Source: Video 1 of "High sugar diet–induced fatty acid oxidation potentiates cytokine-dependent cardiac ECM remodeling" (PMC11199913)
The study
The authors rear adult flies on a normal diet (0.15 M sucrose) or a high sugar diet (1 M sucrose) and ask how diet affects the extracellular matrix around the heart, and how the heart works. The fly heart is a contractile tube along the midline of the abdomen, under the dorsal cuticle.

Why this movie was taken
It records the second chamber of the heart in a wild-type (Ore R) fly on the normal diet, the control for a matching film of a fly on the high sugar diet. Analyses used 20-day-old females. The preparation is semi-intact, with neighbouring pericardial cells and fat tissue removed to expose the tube. Bright-field, 20× water immersion lens, no fluorescent marker. One small grey panel on a black background. Captured at 100 fps for 10 s; stated playback 100 fps, but this file has only 300 frames, so it was probably resampled. No clock or scale bar is visible in the frames supplied, and no label marks the edges of the tube.

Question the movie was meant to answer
How do the walls of the heart chamber move over time, and what is the rhythm of the beat?

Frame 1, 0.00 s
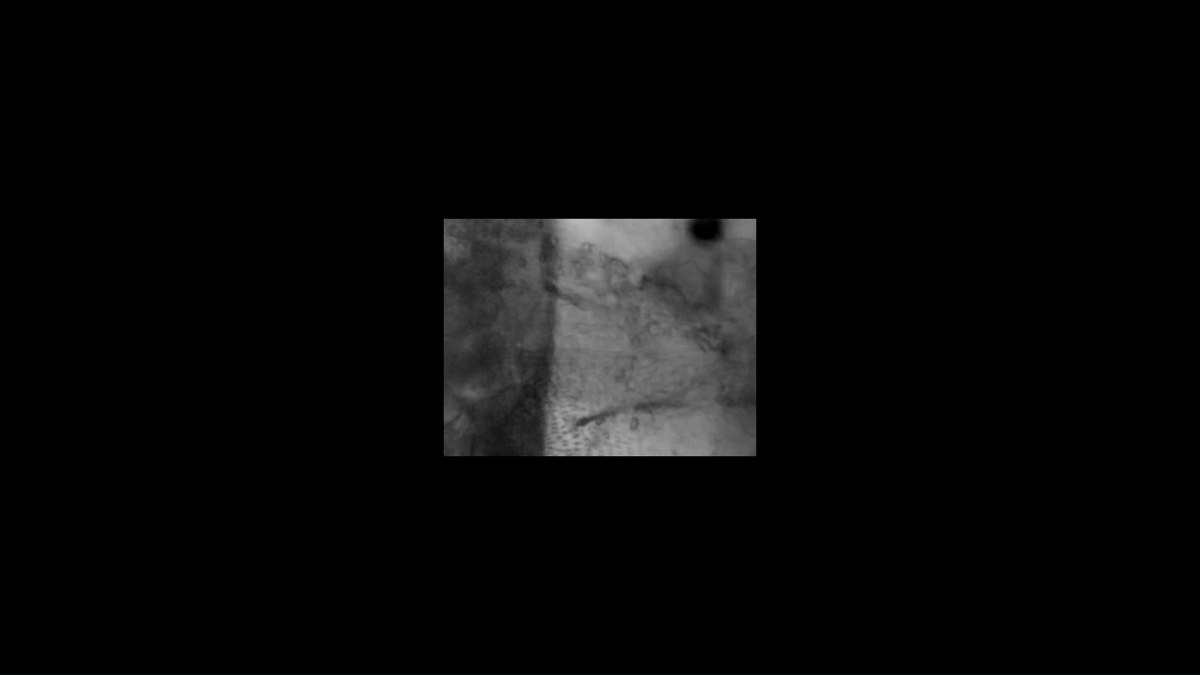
The fly heart is a tube of paired cardiomyocytes that pumps hemolymph in an open circulation. Circumferential myofibrils shorten to narrow the lumen in systole. In diastole the cells relax, and the wall is drawn back outward by elastic recoil and by its suspension, in which alary muscles and a matrix rich in collagen IV and the collagen-like protein Pericardin tether the tube to the body wall. Hemolymph enters through ostia, and valves separate the chambers. The beat is myogenic, so it can continue in an opened abdomen where the central nervous input has been removed. Matrix stiffness should affect how far and how fast the wall relaxes, which is why this normal-diet heart serves as the reference for high sugar.

Here the second chamber lies against the dorsal cuticle, whose pigmented band and rows of fine hairs show through the preparation. The tube probably runs across the paler area between two oblique dark lines, which may be its walls, though tracheae or alary fibres could look similar. Faint lengthwise striations between them may be the ventral longitudinal muscle, and the rounded bodies nearby are probably leftover pericardial or fat cells. The gap between the lines is wide, which would fit a relaxed chamber, but one frame cannot establish the phase of the beat.

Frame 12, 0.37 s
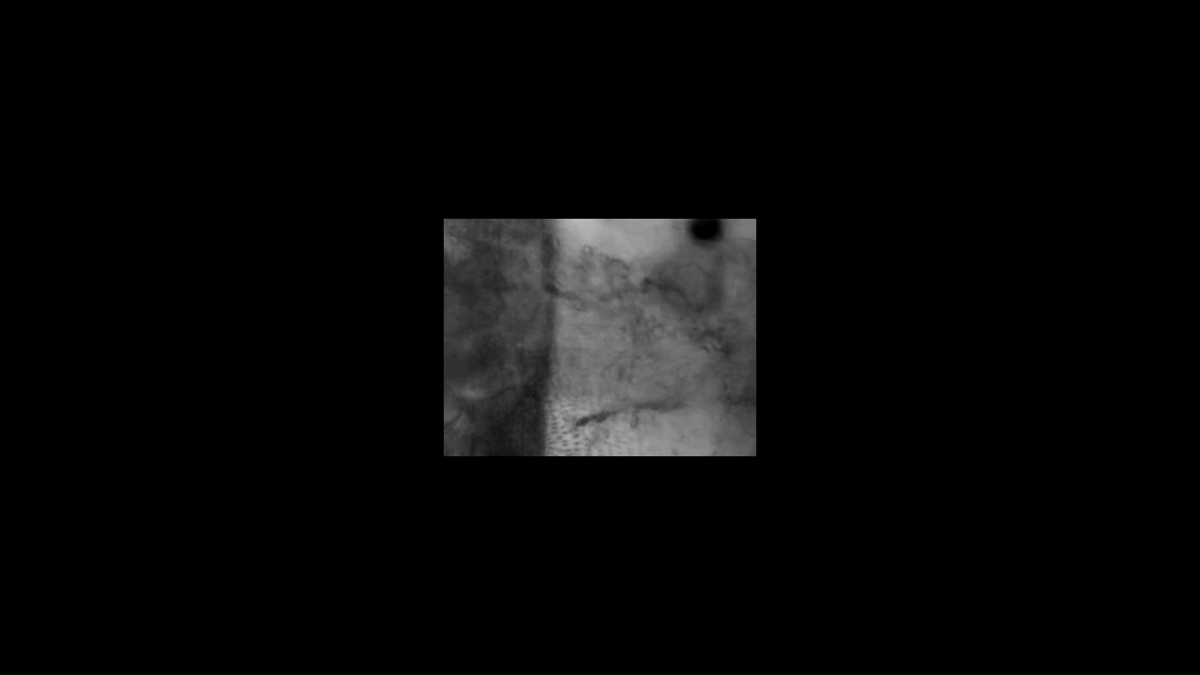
The heart sits in diastole for the first 0.33 s, with the chamber and its surroundings motionless, and then by 0.37 s it has probably entered systole. Leftover cells on one flank and the folded tissue farther along it have been drawn toward the midline, a small body on the opposite flank shifts the other way, and the lengthwise striations have blurred. Opposed inward movement fits circumferential myofibrils shortening together, more than drift of the whole preparation, since the cuticle hairs and pigmented band stay put. Some of the blurring could come from the tube moving out of focus.

The abrupt start suggests that a myogenic depolarization released calcium across the chamber nearly at once, though neither is reported here. The images before it are so nearly identical that they may be a held or heavily compressed picture, so they show a relaxed chamber but not reliably how long it rested. The oblique lines keep their outer ends fixed while one fades along its length, so they now look less like the walls and more like attachments or tracheae. One onset cannot give the beat rate.

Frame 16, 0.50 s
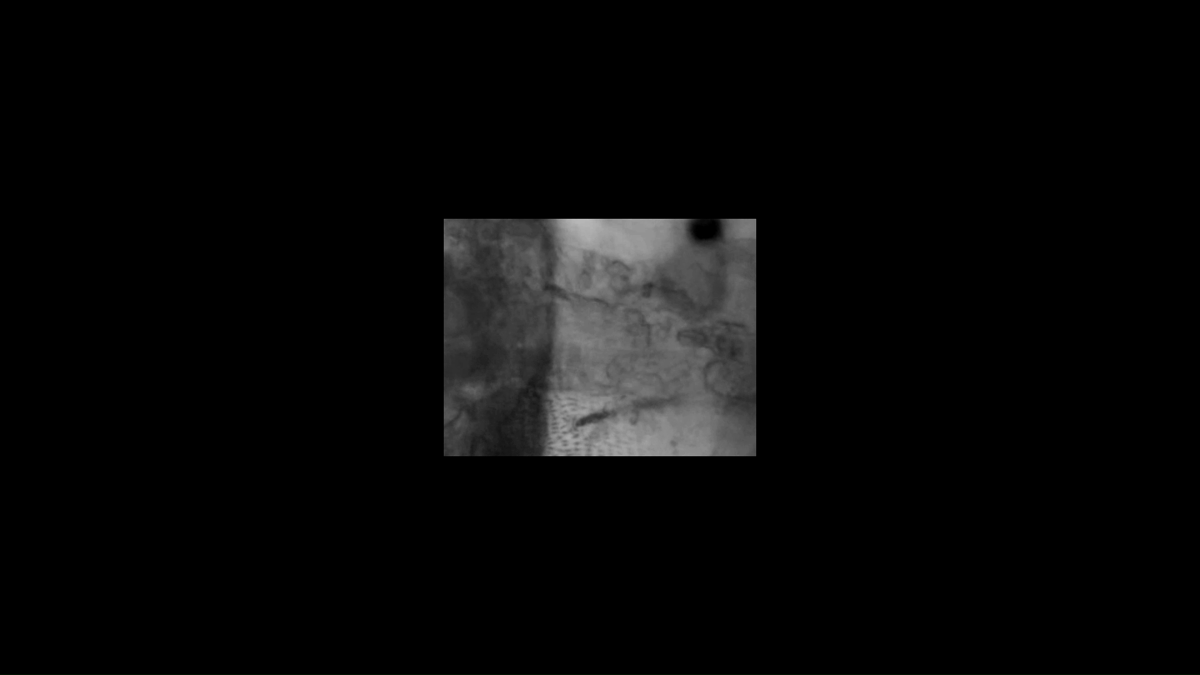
The chamber completes its contraction, holds briefly, and begins to relax. Most of the inward movement comes between 0.37 and 0.40 s. By 0.43 s both flanks are closest together, with a sharp edge on each side and more haired cuticle uncovered along one of them. They barely move through 0.47 s, and by 0.50 s both edges have moved slightly back outward and the one beside the hairs has faded.

The cardiomyocytes therefore shorten over roughly 0.1 s and stay near peak for at least one 33 ms frame interval. The start of widening probably reflects calcium being pumped back into the sarcoplasmic reticulum, so that stretched tethers and matrix can pull the wall out.

These edges are better candidates for the walls. The line I had come to favour as an attachment on one flank now looks partly like wall, while the fixed oblique line over the hairs still does not. Diastole is not yet restored, and the beat period remains unknown.

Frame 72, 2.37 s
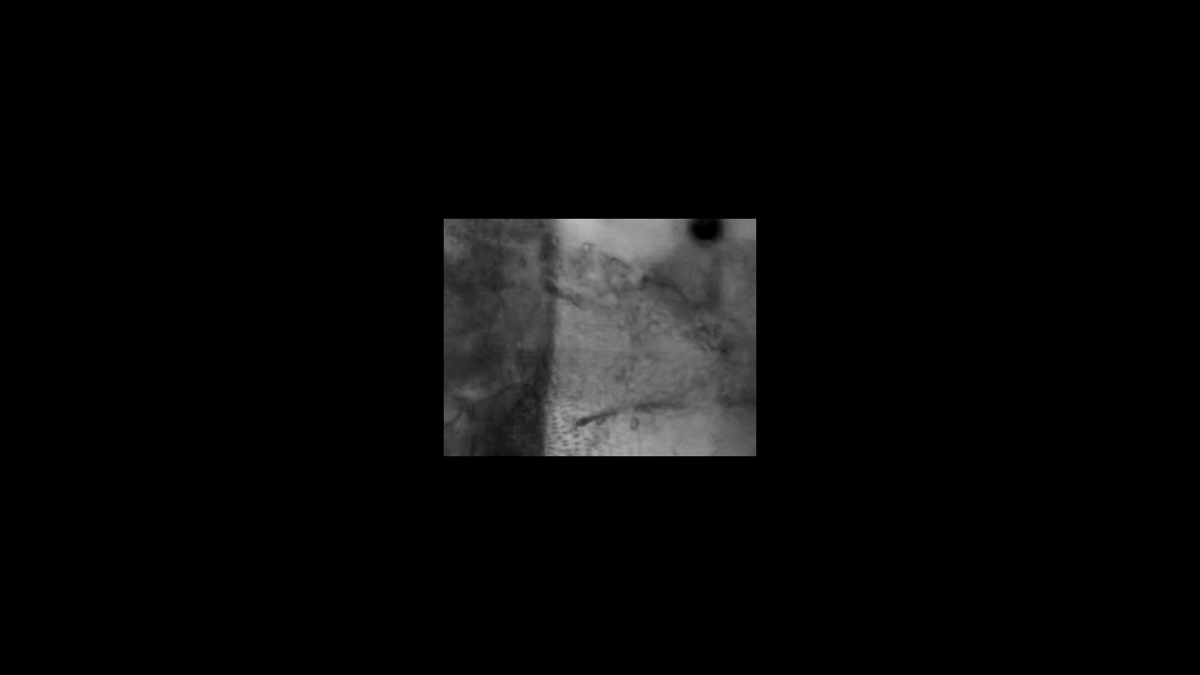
The chamber completes three more beats and is back in diastole, resting between contractions as this myogenic pump does. The cardiomyocytes are half shortened at about 0.88, 1.39 and 1.90 s. In the third of these beats they start shortening between 1.87 and 1.91 s, and the flanks are drawn closest near 2.0 s. Relaxation is already clear at 2.07 s, almost complete by 2.14 s and settled by about 2.2 s. The wall then covers part of the haired cuticle again, the cells on the opposite flank have moved back outward, and little changes through 2.37 s.

Contraction plus relaxation therefore takes about 0.3 s, and rest about 0.2 s. With the first onset near 0.37 s, the period is 0.51 s, roughly two beats per second. The motionless opening does not fit that cycle: at this rate the chamber should still have been contracted at 0.00 s. Either a longer pause preceded the first beat or the recording opens on a held image.

The quick return to nearly the same resting position suggests that calcium clears promptly and that the elastic tethers and matrix reopen the tube without obvious slackening, but neither is measured here. Tissue farther along also slides lengthwise during the beat, so some of the motion is passive pulling or focus change rather than wall narrowing.

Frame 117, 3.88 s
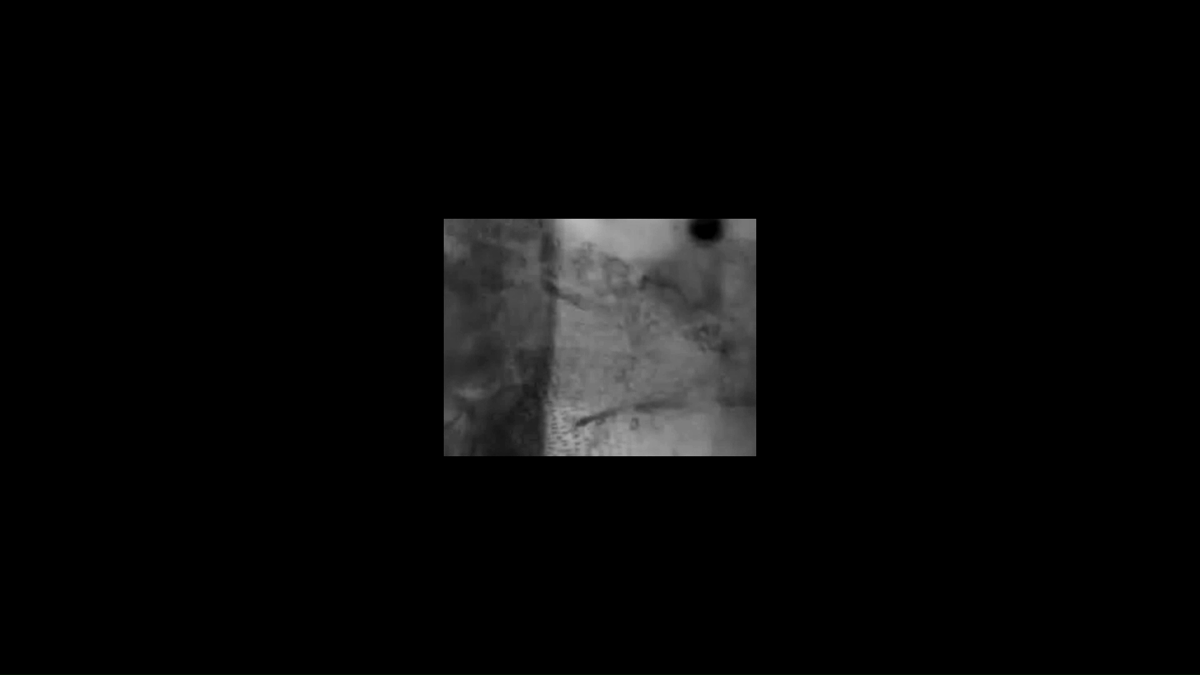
The chamber is again in diastole after three more beats much like the earlier ones, so this myogenic pump keeps its stroke and resting width. In the latest, the cardiomyocytes begin shortening between 3.38 and 3.44 s and bring the flanks closest near 3.51 s. They are still largely contracted at 3.58 s, then let the wall move clearly outward by 3.61 s and almost fully by 3.68 s. The flank cells regain their 2.37 s positions, and the wall rests through 3.88 s; the softer texture there is compression.

Active force therefore probably outlasts shortening briefly before calcium removal lets the tethers and matrix reopen the tube. At peak, the flank opposite the hairs forms one continuous edge, supporting its identity as wall, while the oblique line over the hairs stays nearly fixed.

The three contractions are half complete at about 2.41, 2.93 and 3.44 s. They follow one another and the previous beat at 0.51–0.52 s, with none missed, so the pacemaker is steady at about two beats per second.

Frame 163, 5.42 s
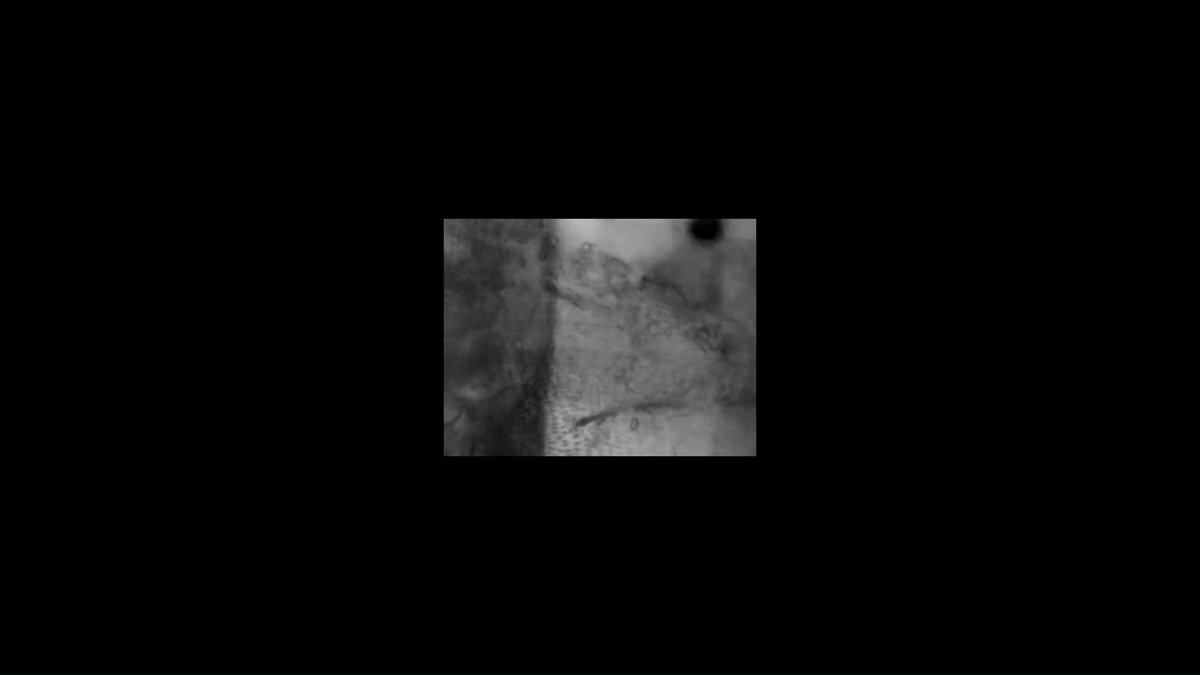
The chamber has kept its rhythm and resting width through three more beats, and is back in diastole with the wall and flank cells almost where they lay at 3.88 s. In the latest beat, the cardiomyocytes begin shortening between 4.92 and 4.98 s and have the flanks near their closest at 5.05 s, when both walls form sharp edges. The wall is moving outward by 5.12 s, is mostly out by 5.18 s and settles by about 5.22–5.28 s. The last part of relaxation is slower, perhaps because stretched tethers and matrix lose tension as they shorten.

At peak, the wall opposite the hairs bends sharply toward the midline beside a cluster of rounded cells. This could be an ostium or valve region, or simply tissue pulled into focus.

The contractions are half complete at about 3.95, 4.46 and 4.97 s, again 0.51 s apart with none missed. That evenness, with the same stroke each time, points to a steady myogenic pacemaker that triggers a full contraction in every cycle.

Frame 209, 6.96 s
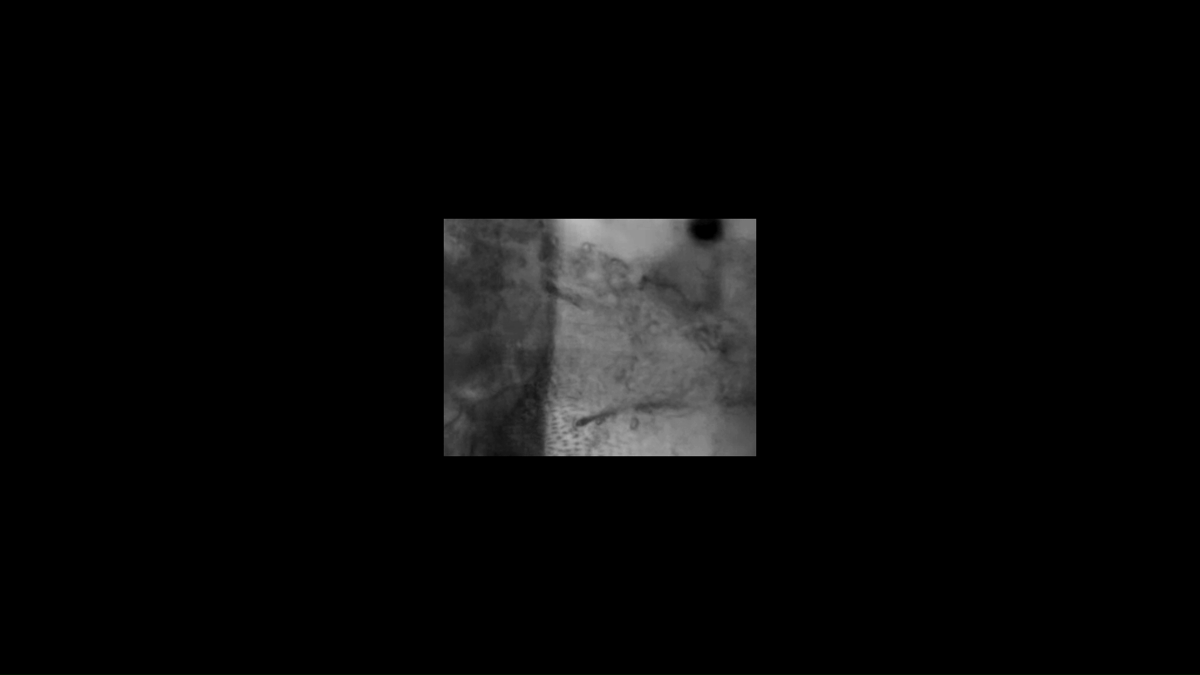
The chamber has kept beating without losing stroke or resting width. After three more beats it is back in diastole, with the flank cells and the wall over the hairs where they lay at 5.42 s. In the latest, the cardiomyocytes begin shortening between 6.45 and 6.52 s and hold the flanks closest near 6.59 s. They have eased only slightly by 6.66 s, then release most of the wall by 6.76 s and settle by about 6.82 s. Relaxation again ends with a slow tail, and the whole movement lasts about 0.3 s, leaving about 0.2 s of full rest.

The sharp bend in the wall opposite the hairs returns at peak and dissolves on relaxation. This favours a fixed structure, perhaps an ostium or valve, although focus could still reveal it.

The contractions are half complete at about 5.49, 6.00 and 6.52 s, so the pacemaker still keeps a period of about 0.51–0.52 s.

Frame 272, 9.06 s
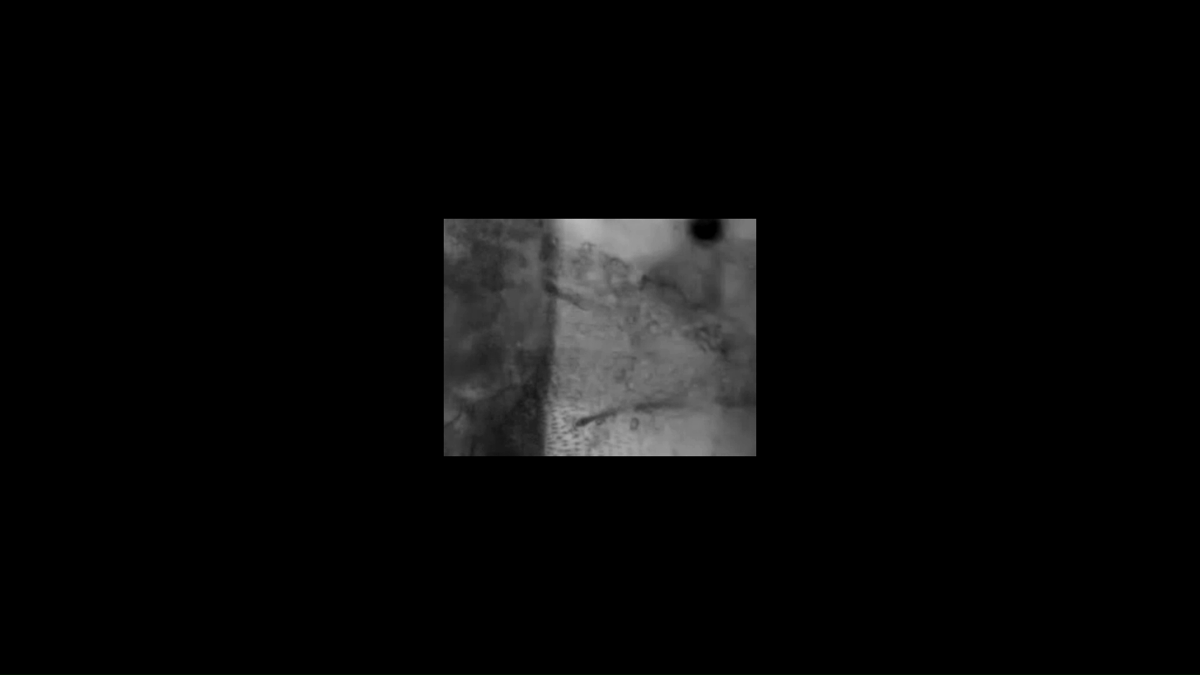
The chamber beats four more times with an unchanged stroke and keeps its rate of about two beats per second. The contractions are half complete at about 7.04, 7.56, 8.08 and 8.59 s, so the intervals are 0.51–0.53 s with no missed or extra beat, the mark of a steady myogenic pacemaker. At the last of these the cardiomyocytes are at rest at 8.56 s and have already drawn both walls in by 8.63 s.

The heart muscle stays near full shortening through 8.70 s, and the wall is about half way back out at 8.76 s, mostly out by 8.80 s and settled by about 8.86–8.93 s. It then rests through 9.06 s with the flank cells where they lay at 6.96 s. Calcium removal and elastic recoil therefore probably still restore the tube fully before each new depolarization.

The bend in the wall opposite the hairs recurs at peak. A rounded outline also shows near the other wall, perhaps a pericardial cell or valve tissue brought into focus.

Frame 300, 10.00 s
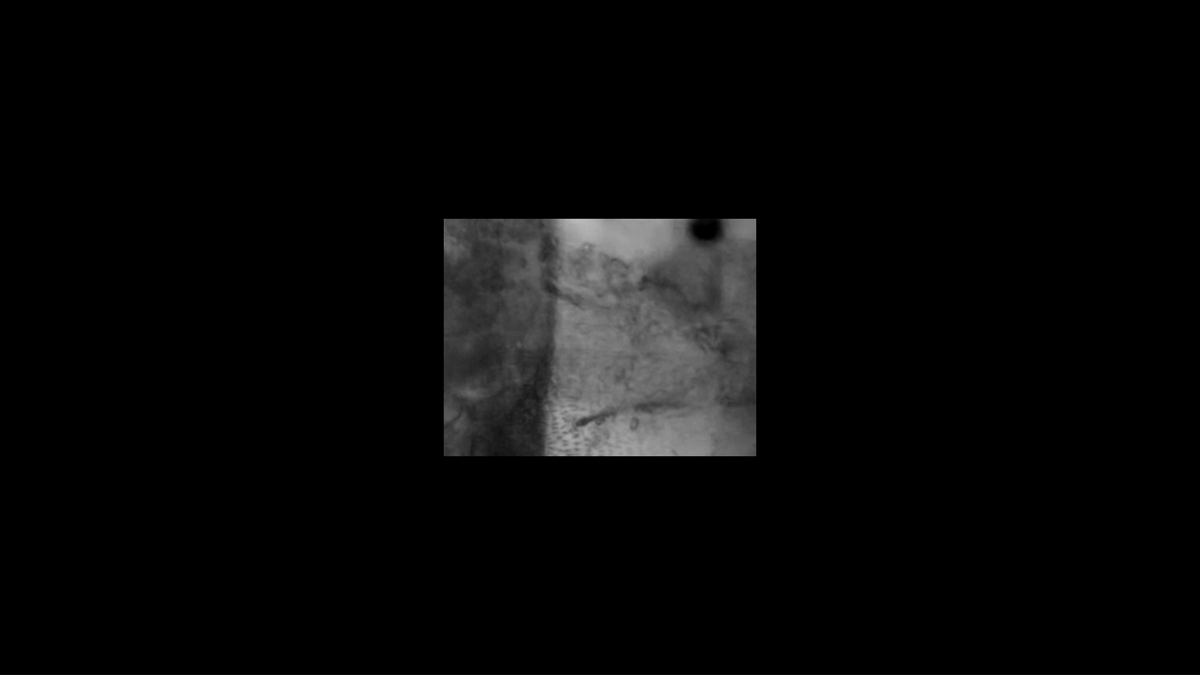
The chamber makes two more beats and ends the recording in diastole, so the myogenic pump has kept time and returned to about the same resting width in every beat. In the last, the cardiomyocytes start shortening between 9.60 and 9.63 s and bring both walls to sharp edges near 9.70 s. The walls begin to ease by 9.77 s, move mostly outward by 9.83–9.87 s and settle by about 9.93 s, leaving the flank cells where they lay at 9.50 s.

The two contractions are half complete at about 9.11 and 9.63 s. The pacemaker therefore still fires about twice per second, with roughly 0.3 s of movement and 0.2 s of rest per beat. Its period has lengthened only slightly, from about 0.51 s early on to about 0.52 s.

The bend and rounded outline reappear together at peak, again suggesting a fixed ostium or valve region. Prompt, repeatable reopening fits compliant matrix and tethers, but testing that needs the high-sugar heart.

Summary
The second heart chamber works as a myogenic pump: circumferential myofibrils shorten to narrow the tube, then calcium removal presumably lets stretched matrix and tethers reopen it. Calcium and tension were not measured. The chamber was still until about 0.35 s, then contracted 19 times, with the last onset near 9.6 s. In each beat the walls moved inward within about 0.1 s, stayed near their closest briefly, moved mostly outward by about 0.2–0.25 s and settled by about 0.3 s. About 0.2 s of rest followed. The wall over the hairs keeps its resting place and its inward travel to within a few percent of that travel, so I see no progressive narrowing or widening. Beats follow at nearly equal intervals, with none missed or extra. The opening stillness is not an ordinary diastole: at this rate the chamber should have been contracted at 0.00 s. It was a longer pause or a held image at the start of the file; the opening frames are nearly identical, so I cannot tell which.

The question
The movie answers the rhythm clearly and the wall motion partly. There are 18 intervals in about 9.25 s, a period near 0.51 s and a rate near 1.95 Hz, if the file preserves real time. Interpolated intervals run only from 0.50 to 0.53 s, lengthening by about 2% over the recording. The walls move inward together, pause and return outward; the frames at 0.00 and 0.50 s contrast rest with early relaxation, and those near 2.01, 3.51 and 9.70 s show peak contraction. The wall over the hairs travels roughly an eighth of the gap left between the walls at peak. The opposite wall also moves out on relaxation but its edge is lost before rest, and scale is absent, so diameter and full fractional shortening remain unmeasured. The matching high-sugar film shows a slower rhythm, near 1.3 Hz, but one fly per diet cannot establish a diet effect.

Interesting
First, relaxation ends slowly: the wall and flank return quickly, then creep to rest, a curve repeated in every beat. It could reflect viscoelastic matrix or residual active tension; in fly hearts, lower SERCA activity accompanies slower calcium decay (PMC9338278). I am fairly sure of the tail, unsure of its cause. High-speed calcium imaging with wall tracking, before and after Pericardin or collagen IV knockdown, would separate them.

Second, the wall opposite the hairs bends sharply at peak, with a rounded outline near the other wall. A fixed ostium or valve region is possible, but focus change could also reveal it. I am fairly confident that it recurs, but confidence in its identity is low. Volumetric imaging with myofibril and valve-cell labels would test this.

Third, tissue along the tube slides lengthwise during beats, in places about as far as it moves inward. Longitudinal muscle, a neighbouring chamber or passive tethering could pull it. I am fairly sure of the sliding, not its source. Tracking several chambers with calcium reporters, then cutting selected attachments, could distinguish these.

